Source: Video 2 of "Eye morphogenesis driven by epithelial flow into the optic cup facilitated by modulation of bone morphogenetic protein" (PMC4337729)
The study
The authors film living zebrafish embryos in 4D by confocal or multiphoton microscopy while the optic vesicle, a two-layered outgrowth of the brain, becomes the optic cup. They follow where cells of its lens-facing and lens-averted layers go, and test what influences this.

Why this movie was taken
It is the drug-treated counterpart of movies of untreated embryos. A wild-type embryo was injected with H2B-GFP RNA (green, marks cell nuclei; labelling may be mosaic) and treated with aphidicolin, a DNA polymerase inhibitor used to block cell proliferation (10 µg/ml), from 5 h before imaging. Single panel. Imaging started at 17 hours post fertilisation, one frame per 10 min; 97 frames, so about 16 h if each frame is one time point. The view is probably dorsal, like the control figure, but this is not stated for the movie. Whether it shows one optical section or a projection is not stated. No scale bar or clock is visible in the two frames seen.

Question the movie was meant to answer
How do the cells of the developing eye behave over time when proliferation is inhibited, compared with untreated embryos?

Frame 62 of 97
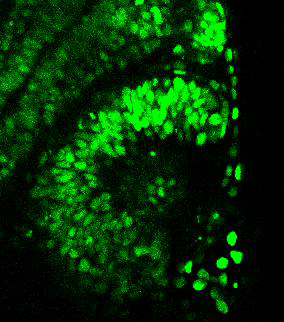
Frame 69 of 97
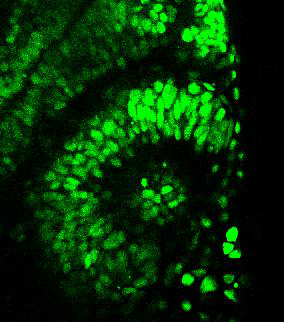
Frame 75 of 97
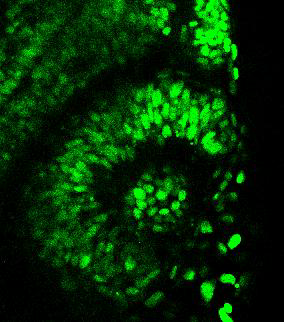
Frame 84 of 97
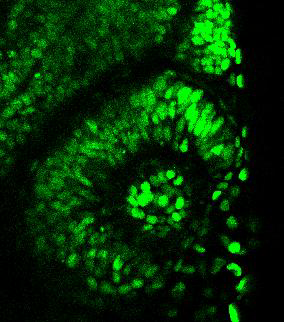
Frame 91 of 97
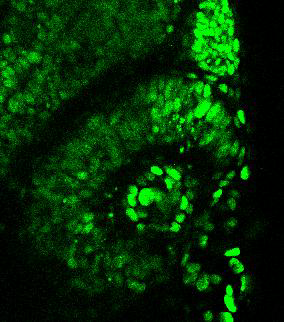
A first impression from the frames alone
Repeated nuclear fragmentation concentrated at the basal edge of the far arm. Seen: rounded bodies appear around frame 61. A distinct basal-edge nucleus seen around frame 72 is reduced to fragments by about frame 77. Another at frame 84 is a chain of fragments at frame 86, and many specks follow in frames 88-97. The periocular arm shows much less of this. Inference: apoptosis from replication stress is probable, but the repeated place needs explaining. Established knowledge: zebrafish retinal neurogenesis begins in the ventronasal retina at roughly this age, and ganglion cells settle basally. If the far arm is nasal, the drug may preferentially kill cells approaching their last division, or some early differentiating cells. Bright labelling there could make death easier to see.

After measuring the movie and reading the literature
Drug-treated fish eye cells break up basally
In one zebrafish eye whose DNA copying is blocked, a few nuclei near the lens-facing surface break into pieces late in the film, in the nose-side arm and at the back of the cup; the paper already mentions drug-related cell death, and too few events are seen to show that one arm is favoured.

The claim that nuclear break-up is concentrated in the nasal arm does not pass a count. When repeat detections were merged and the rim and skin left out, frames 72-97 held five fragment sites: four nasal, one at the back, none temporal. Up to frame 90 there were two, both nasal; with equal death and the measured visibility this happens about one time in six. A looser rule gives five nasal, four back and one temporal site in the same frames, half involving cells away from the basal edge. The tests that would settle cause and cell type (caspase-3, gammaH2AX, an atoh7 reporter, more treated and vehicle embryos) cannot be run on these movies.

The break-up itself is real. A basal nucleus at frames 71-73 gives way to fragments by 74, and one at 84 to a chain of specks at 85. Four of the five strict sites are basal. But artificial fragments were recovered 32/54 times at the nasal basal edge, 23/54 at the back, 12/54 temporally, and rarely within the nuclear layer, so basal and nasal are where death is easiest to see. Measured without brightness correction, basal specks are denser nasally at 72-90 (5.4 against 2.0 at the back); relative to fluorescence, specks across the whole wall are not.

Death is older and wider than the reader said: debris lies on the lens-averted side at frames 1-12 and at the temporal rim at 25-30. Undrugged eyes are not clean: faint nasal basal specks appear in the untreated embryo at about 31-33 hpf and fragments in the BMP4 embryo. The untreated eye had no strict group at matched ages, but with low power (16/60 nasally). A drug effect is likely, and unproven here.

Two biological readings stay open. The age fits early ganglion-cell formation. But S-phase nuclei are the most basal, so blocked progenitors could die there without any neuronal fate. Neither was tested, and the early vesicle debris suggests that neurogenesis is not needed for death.

The authors already state low-level cell death as a side effect of aphidicolin, and show stills of this embryo without mapping it. Replication defects killing zebrafish retinal progenitors and new neurons are known. What remains new is a possible nasal-then-back order resting on three basal sites in one section of one embryo, which I would treat as a prompt for staining rather than a finding.

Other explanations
1. Visibility alone sets the place. For: basal recovery 32/54 nasal, 23/54 back, 12/54 temporal, mid-depth near zero; 2 of 2 early sites nasal has p = 0.17 under equal death; looser grouping gives 5 nasal, 4 back, 1 temporal. Against: uncorrected basal speck rate is higher nasally at 72-90 (5.4 against 2.0). About 0.5 as the main reason for the pattern.
2. Preferential death of neurogenic cells following the ganglion-cell wave. For: far arm is nasal; frame 77 is 29.7 hpf by arithmetic from 17 hpf; ganglion-cell generation starts after 26 hpf and has spread ventronasally by 35 hpf (PMC4823885). Against: no reporter; section's dorsoventral level unknown; vesicle death at frames 1-12 precedes neurogenesis; nasal excess not significant. About 0.12.
3. Progenitors blocked in S phase dying where their nuclei lie. For: drug mode of action, basal S-phase position. Against: no S-phase marker. It explains 'basal' but not 'nasal'. About 0.35 as the main cause of the basal position; it can hold together with 1.
4. Normal death or phototoxicity. For: specks in undrugged Videos 4 and 6. Against: 0 groups of 3 in Video 4; TUNEL-positive cells rare in wild-type retina, 29-101 hpf (PMC9363121). About 0.25 as the main source.
5. Fragments move away from the place of death: they scatter within 10 min (frames 84-86). Untested.
6. Mitoses or noise: specks multiple per site, no paired plates seen. Under 0.05 for the followed examples; single specks do include noise.

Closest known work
NEAREST: the source, PMC4337729 (opened; figure): same embryo and drug, low-level cell death stated. Left as new: only where and when it is seen in this one section.
PMC9363121 (opened in passages): zebrafish banp mutants, replication stress and tp53-dependent apoptosis in progenitors and newly differentiating neurons. Same kind of death; genetic and after 48 hpf, no live nasal sequence. Its reference list has Yamaguchi 2008 (DNA primase mutation, apoptosis of retinal neurons); not found in search, so known only by title.
PMC7270345 (opened in passages): gins1/gins2 mutants, S-phase arrest and death in proliferating retina and tectum at 2 dpf.
PMC2570612 (opened in passages): elys mutants sensitised to replication inhibitors; wild-type larvae tolerated hydroxyurea.
PMC4823885 (opened in passages): timing of ventronasal ganglion-cell generation.
PMC7648607, PMC7591577 (not opened, listed): mouse ATRIP loss and progenitor death.

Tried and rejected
First detector fired on small nuclei and noise, about 25-55 per frame. Frame-by-frame group counts (8 nasal, 0 back in 72-90) were withdrawn as evidence for place after merging repeats and removing rim/skin detections left 2 sites. The group at frame 68 at the back is isolated and was not accepted as death. Zeros in temporal and mid-depth zones were not used as absence, given poor recovery. Video 3 rejected as a control. Lens centre and sector limits were set by eye; early whole-frame groups include skin nuclei and were not counted. Change made on checking: 'nasal lead probably not all bias' in my first draft is dropped.

